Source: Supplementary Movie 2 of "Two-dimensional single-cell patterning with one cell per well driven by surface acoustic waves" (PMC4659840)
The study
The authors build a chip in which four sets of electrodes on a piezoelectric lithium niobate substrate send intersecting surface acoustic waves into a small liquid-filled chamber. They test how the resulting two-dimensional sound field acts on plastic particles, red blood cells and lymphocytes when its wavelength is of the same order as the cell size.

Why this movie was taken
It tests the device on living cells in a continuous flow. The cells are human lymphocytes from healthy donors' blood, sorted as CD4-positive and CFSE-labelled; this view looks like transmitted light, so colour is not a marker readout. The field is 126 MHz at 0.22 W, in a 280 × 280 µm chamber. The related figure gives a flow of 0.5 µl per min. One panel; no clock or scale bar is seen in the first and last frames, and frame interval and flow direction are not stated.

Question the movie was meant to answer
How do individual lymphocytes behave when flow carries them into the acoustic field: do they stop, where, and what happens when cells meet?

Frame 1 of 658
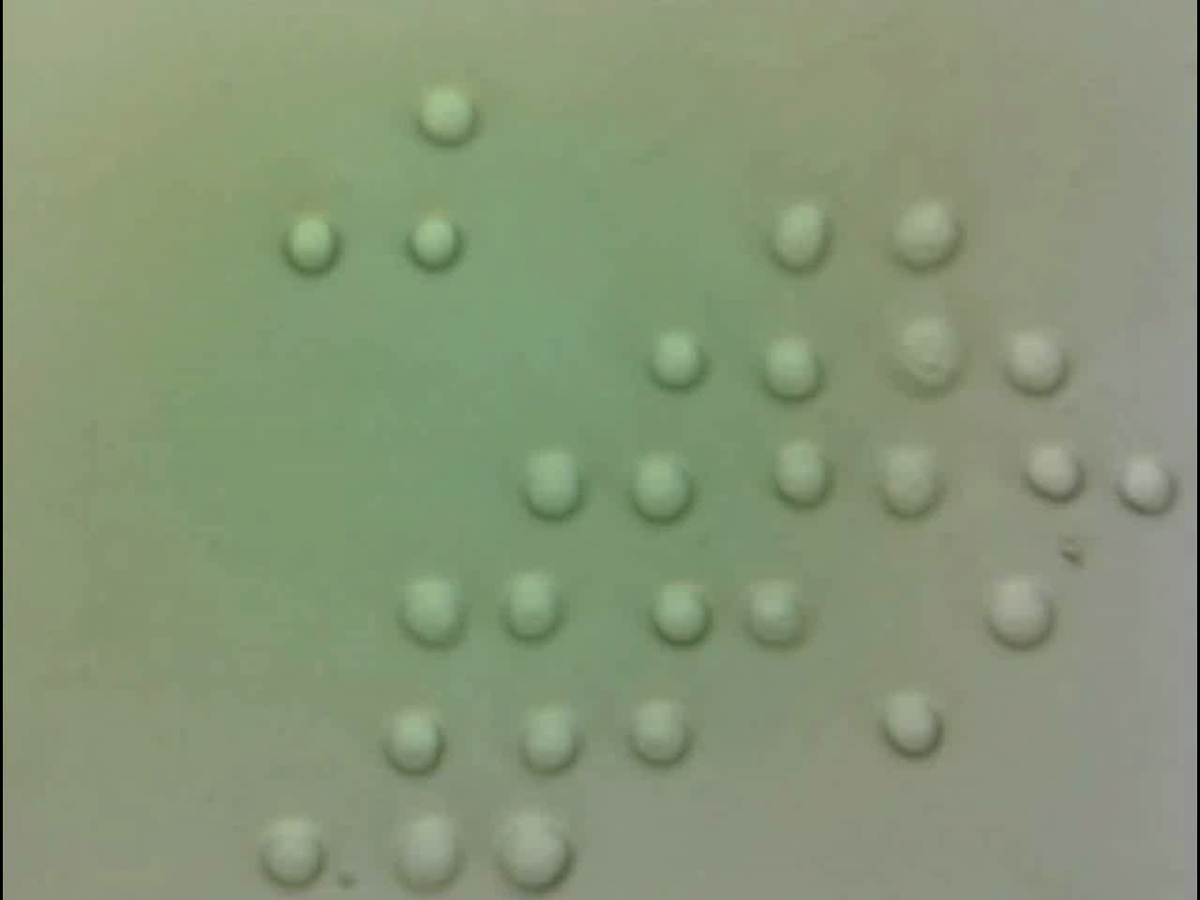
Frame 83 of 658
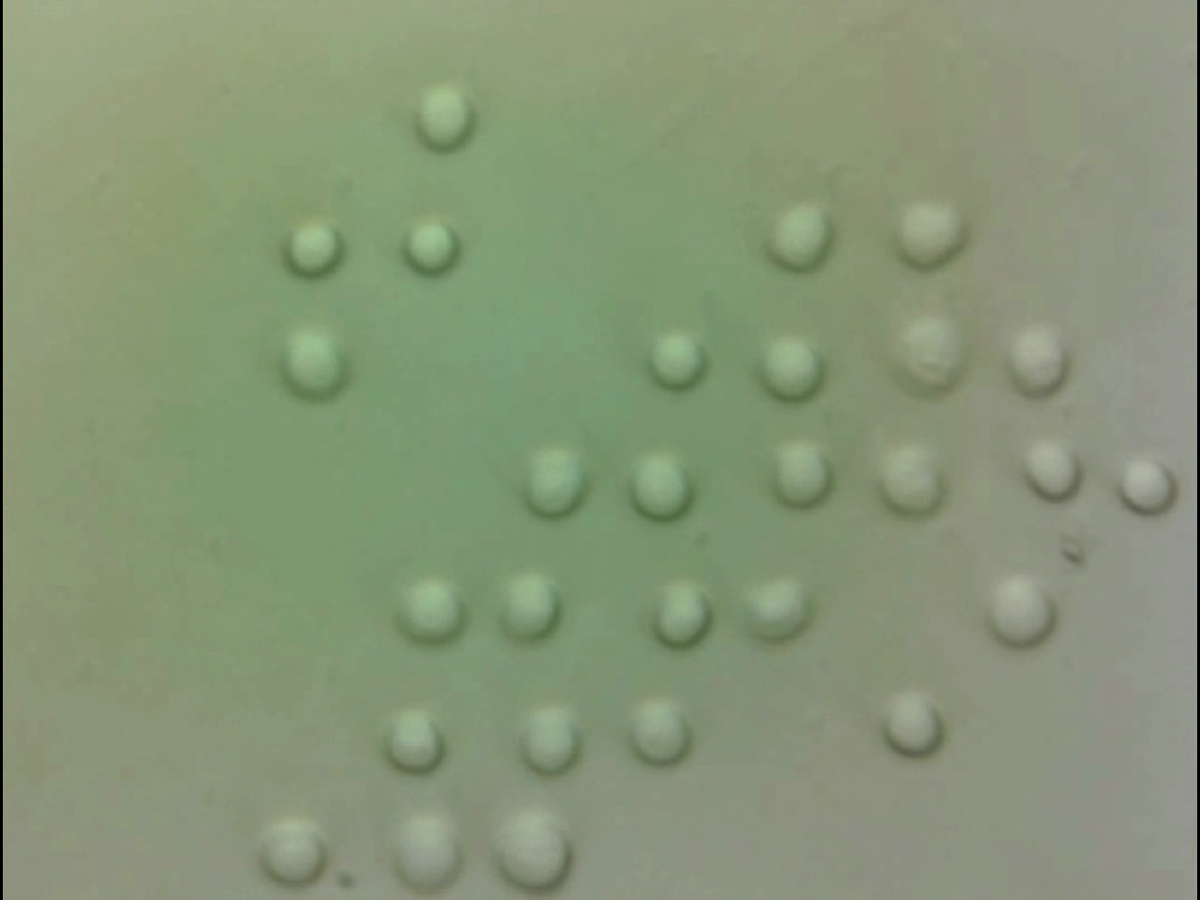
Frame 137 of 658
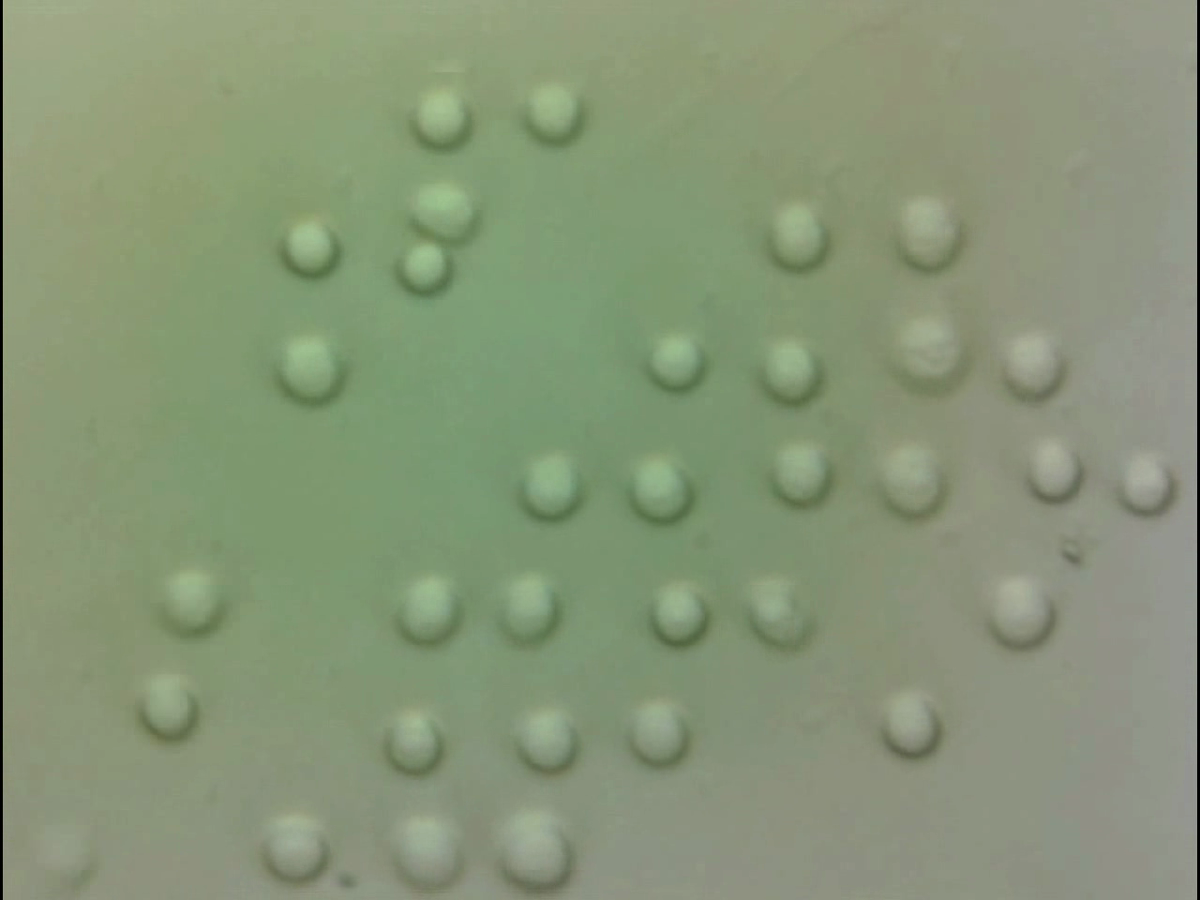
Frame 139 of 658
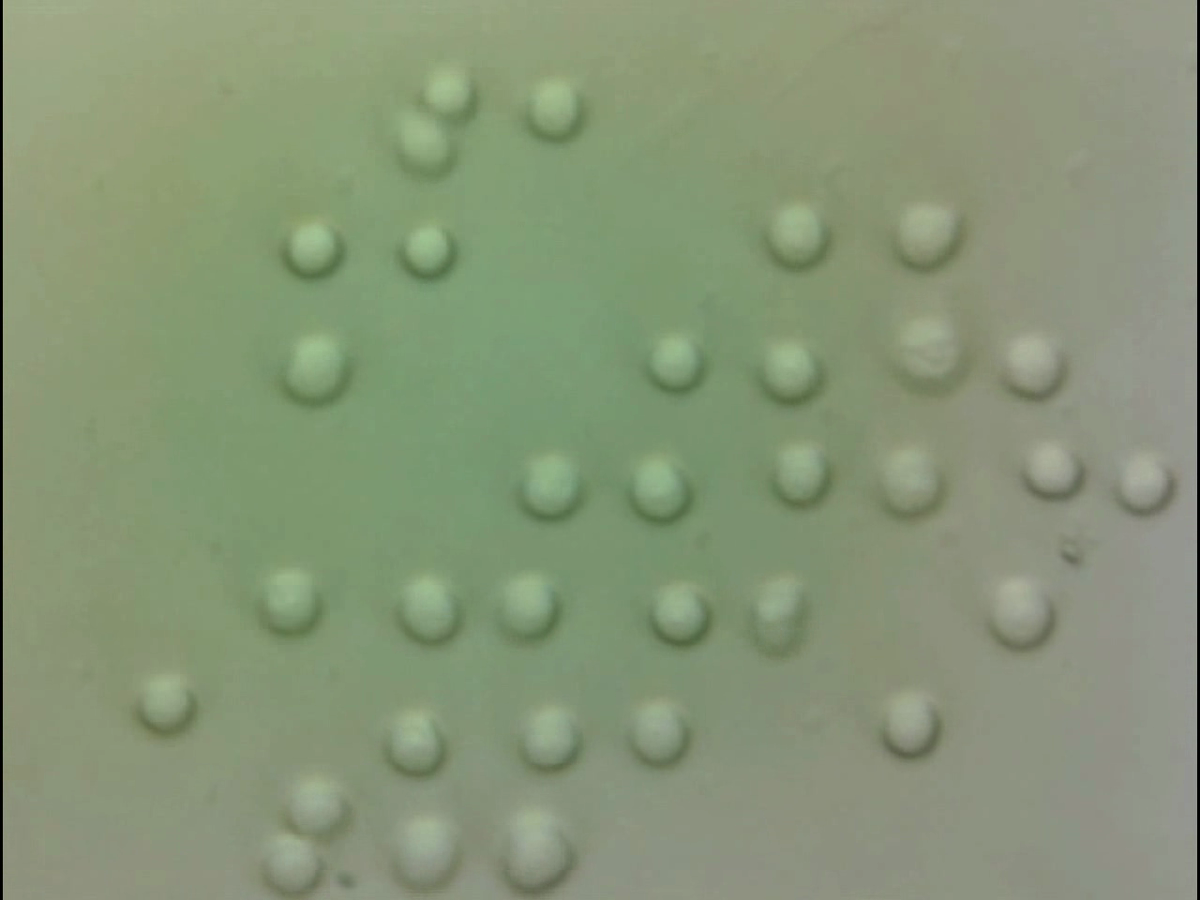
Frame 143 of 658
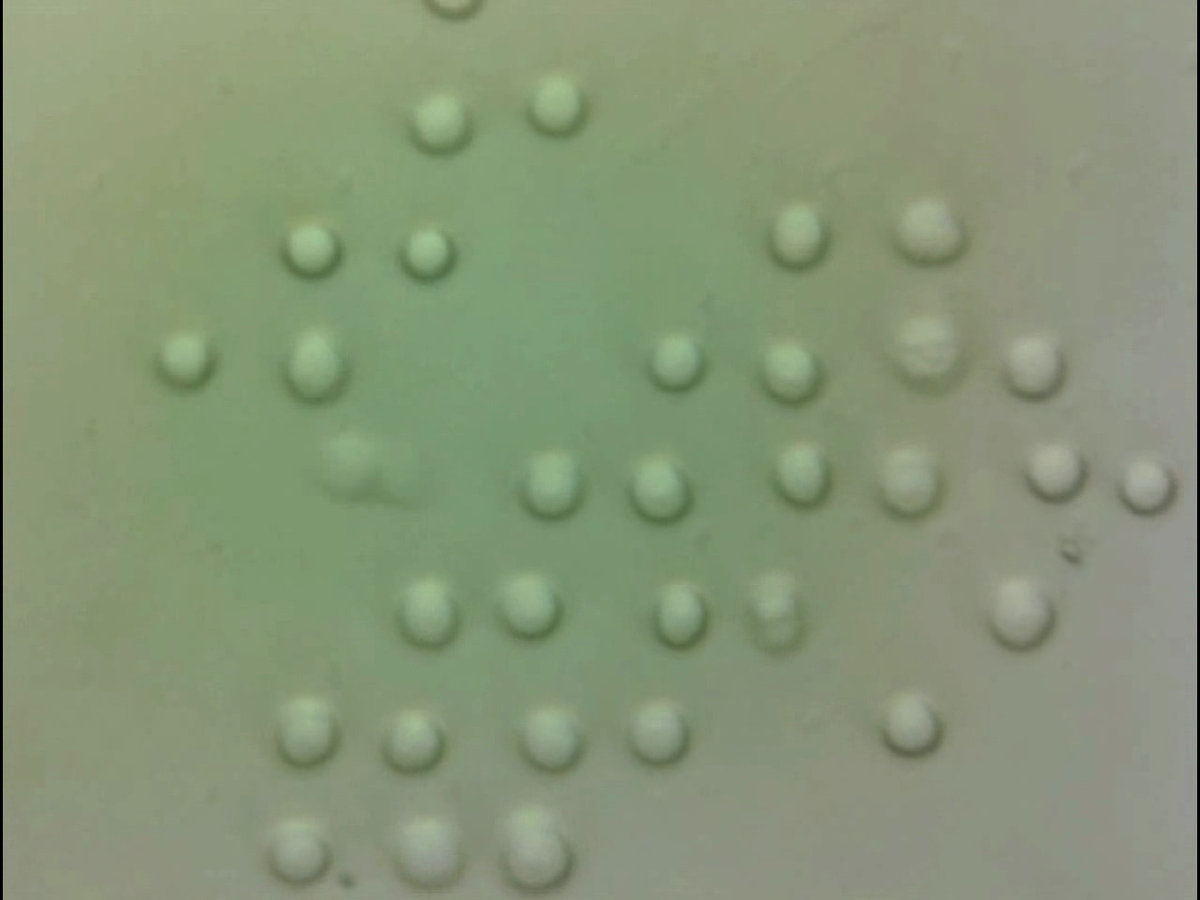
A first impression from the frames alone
The trap sites are not a plain square grid: neighbours within a row alternate between close and wide spacing, and the pattern flips from row to row. Seen: in the crowded rows the T cells sit in couples. By eye on the contact sheets, gaps alternate at roughly 0.8 and 1.2 of the mean step, and couples in the third-lowest row are offset by one site from those in the rows directly above and below. The alternation looks weaker in the upper rows. It belongs to the sites rather than to attraction between cells: the first cell of the second-lowest row and the end cell of the middle row sit at the shifted position both before and after a close neighbour arrives (frames 1 versus 143; 357 versus 375). Established: two coherent crossed standing waves of equal frequency interfere, and their relative phase sets which sites are equivalent. Inference: the two wave directions probably are not independent here, so there may be two sublattices of traps with different offsets and perhaps different holding strengths. The notes treat the lattice as uniform.

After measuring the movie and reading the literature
Lower-row sound traps for cells sit in pairs
In the four lower rows of this one movie, the sound wells holding single T cells alternate between close and wide gaps (16 of 16 gaps), and the order swaps in each next row; the likely but untested cause is that the two crossed sound waves interfere.

The movie shows T cells drifting into a sound field and settling one per well. The wells should form an even square grid half a wavelength apart. In the lower half of the view they do not.

I tracked cell centres in 165 frames and averaged them over 40 sites. In the four lowest rows, 16 of 16 gaps follow one rule: eight average 140.5±5.3 px and eight 102.0±7.0 px, without overlap, and wide and narrow swap places from row to row. The shift lies along x; y shows -0.23±1.17 px. Frames 1 and 657 each show it alone, and a second centroid method agrees. In the upper three rows only 8 of 12 gaps fit and the means are equal. So the first reader's pattern is real, but not for the whole lattice.

Does it belong to the wells or to attraction between cells? Mostly to the wells, though this is less secure than the pattern. Two of three lone lower-row cells are shifted with the predicted sign (12.8 and 7.0 px; the third is 2.8 px the other way), and three of three end cells without a stable close partner still stand far from their neighbour. But only one same-site comparison tests a close partner directly, and there the cell moved 2.9 px toward it. Averaged over all rows, cells without neighbours show no shift (+0.57 px), although most of those are in the upper rows. A small pull between cells may add to the effect.

The cause is untested. A checkerboard shift needs the product of the two waves. In a simple model independent waves never give it; interference alone does not either; interference plus an unbalanced y wave or a push along y gives 0.03-0.06 of a step, against about 0.08-0.10 measured in rows 3-4. The paper drives all four channels from a signal generator, and its vibrometer map shows the centred pattern expected from interference. Against this, jitter did not show alternately tilted traps. The first reader's cause is thus incomplete.

Neither other movie repeats it clearly: Movie 1 gives -3.4±1.9 px, and Movie 3 is too coarse. The published lymphocyte figure does: 10 of 10 lower-row gaps, read by hand, follow the rule.

That crossed waves of one frequency interfere is known; others detune the axes to avoid it (PMC5059748). What remains new is the measured, row-flipping pairing of single-cell traps. Detuning one axis, or sweeping its phase, would decide.

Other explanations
1. Attraction between neighbours (secondary acoustic force), alone about 12%. For: the only same-site test with a close partner moved 2.9 px toward it; sites with more neighbours show larger mean shift (confounded by row). Against: lone (4,8) and (5,1) are shifted by 12.8 and 7.0 px with the predicted sign (2 of 3); 3 of 3 end cells lacking a stable close partner still sit far from their only neighbour; the row-to-row flip is strict. A small added contribution is not excluded.
2. Streaming with checkerboard symmetry, about 7%: would itself need coupling of the crossed waves; not tested.
3. An extra wave of period lambda on one axis, about 5%: predicts row or column parity, both null.
4. Optical distortion or tracking bias, about 2%: smooth distortion cannot alternate site by site; two centroid methods agree.
5. Chance or cell-size scatter, about 2%: permutation p=0.00025 over all 40 sites. The focus on rows 3-6 followed the first reader's hint, so 16 of 16 is not a blind count.
6. Unlisted, about 2%.

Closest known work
Nearest: PMC5059748 (passages opened): droplet arrays from two crossed standing waves, run at slightly different frequencies so that the force fields add; same-frequency in-phase drive changes the aggregates' configuration. Same: coherence between axes reshapes traps. Differs: 5-7 MHz bulk sound, aggregates; no alternating gaps in the passages read.
PMC13304178 (passages opened): four crossed surface-wave transducers at 45 degrees on the same crystal cut; coherent combinations and unequal voltages give lattices or stripes. No checkerboard shift in the passages read.
PMC4659840 (source, opened): see above.
PMC10762448 (opening only; not opened): standing and travelling components in a 2D field.
Left as new: the measured opposite x shift of two checkerboard sublattices in single-cell traps. Search was limited to open papers.

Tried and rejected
Whole-field alternation: rejected, 8 of 12 gaps in rows 0-2, equal means. Alternation along y, by row or by column: null. Opposite jitter tilt on the two sublattices: not found. Movie 1 y signal 6.0±1.9 px fell to 1.6±1.3 px without ghost cells and debris. Pooling cells by neighbour count went against the reading (+0.57, -3.78, -7.26 px) but is confounded by row. My first draft treated all five lower-row before/after comparisons as tests of close pairing; only one is, and this is corrected. A check returned nothing; checks replaced it. No exact duplicate frames.

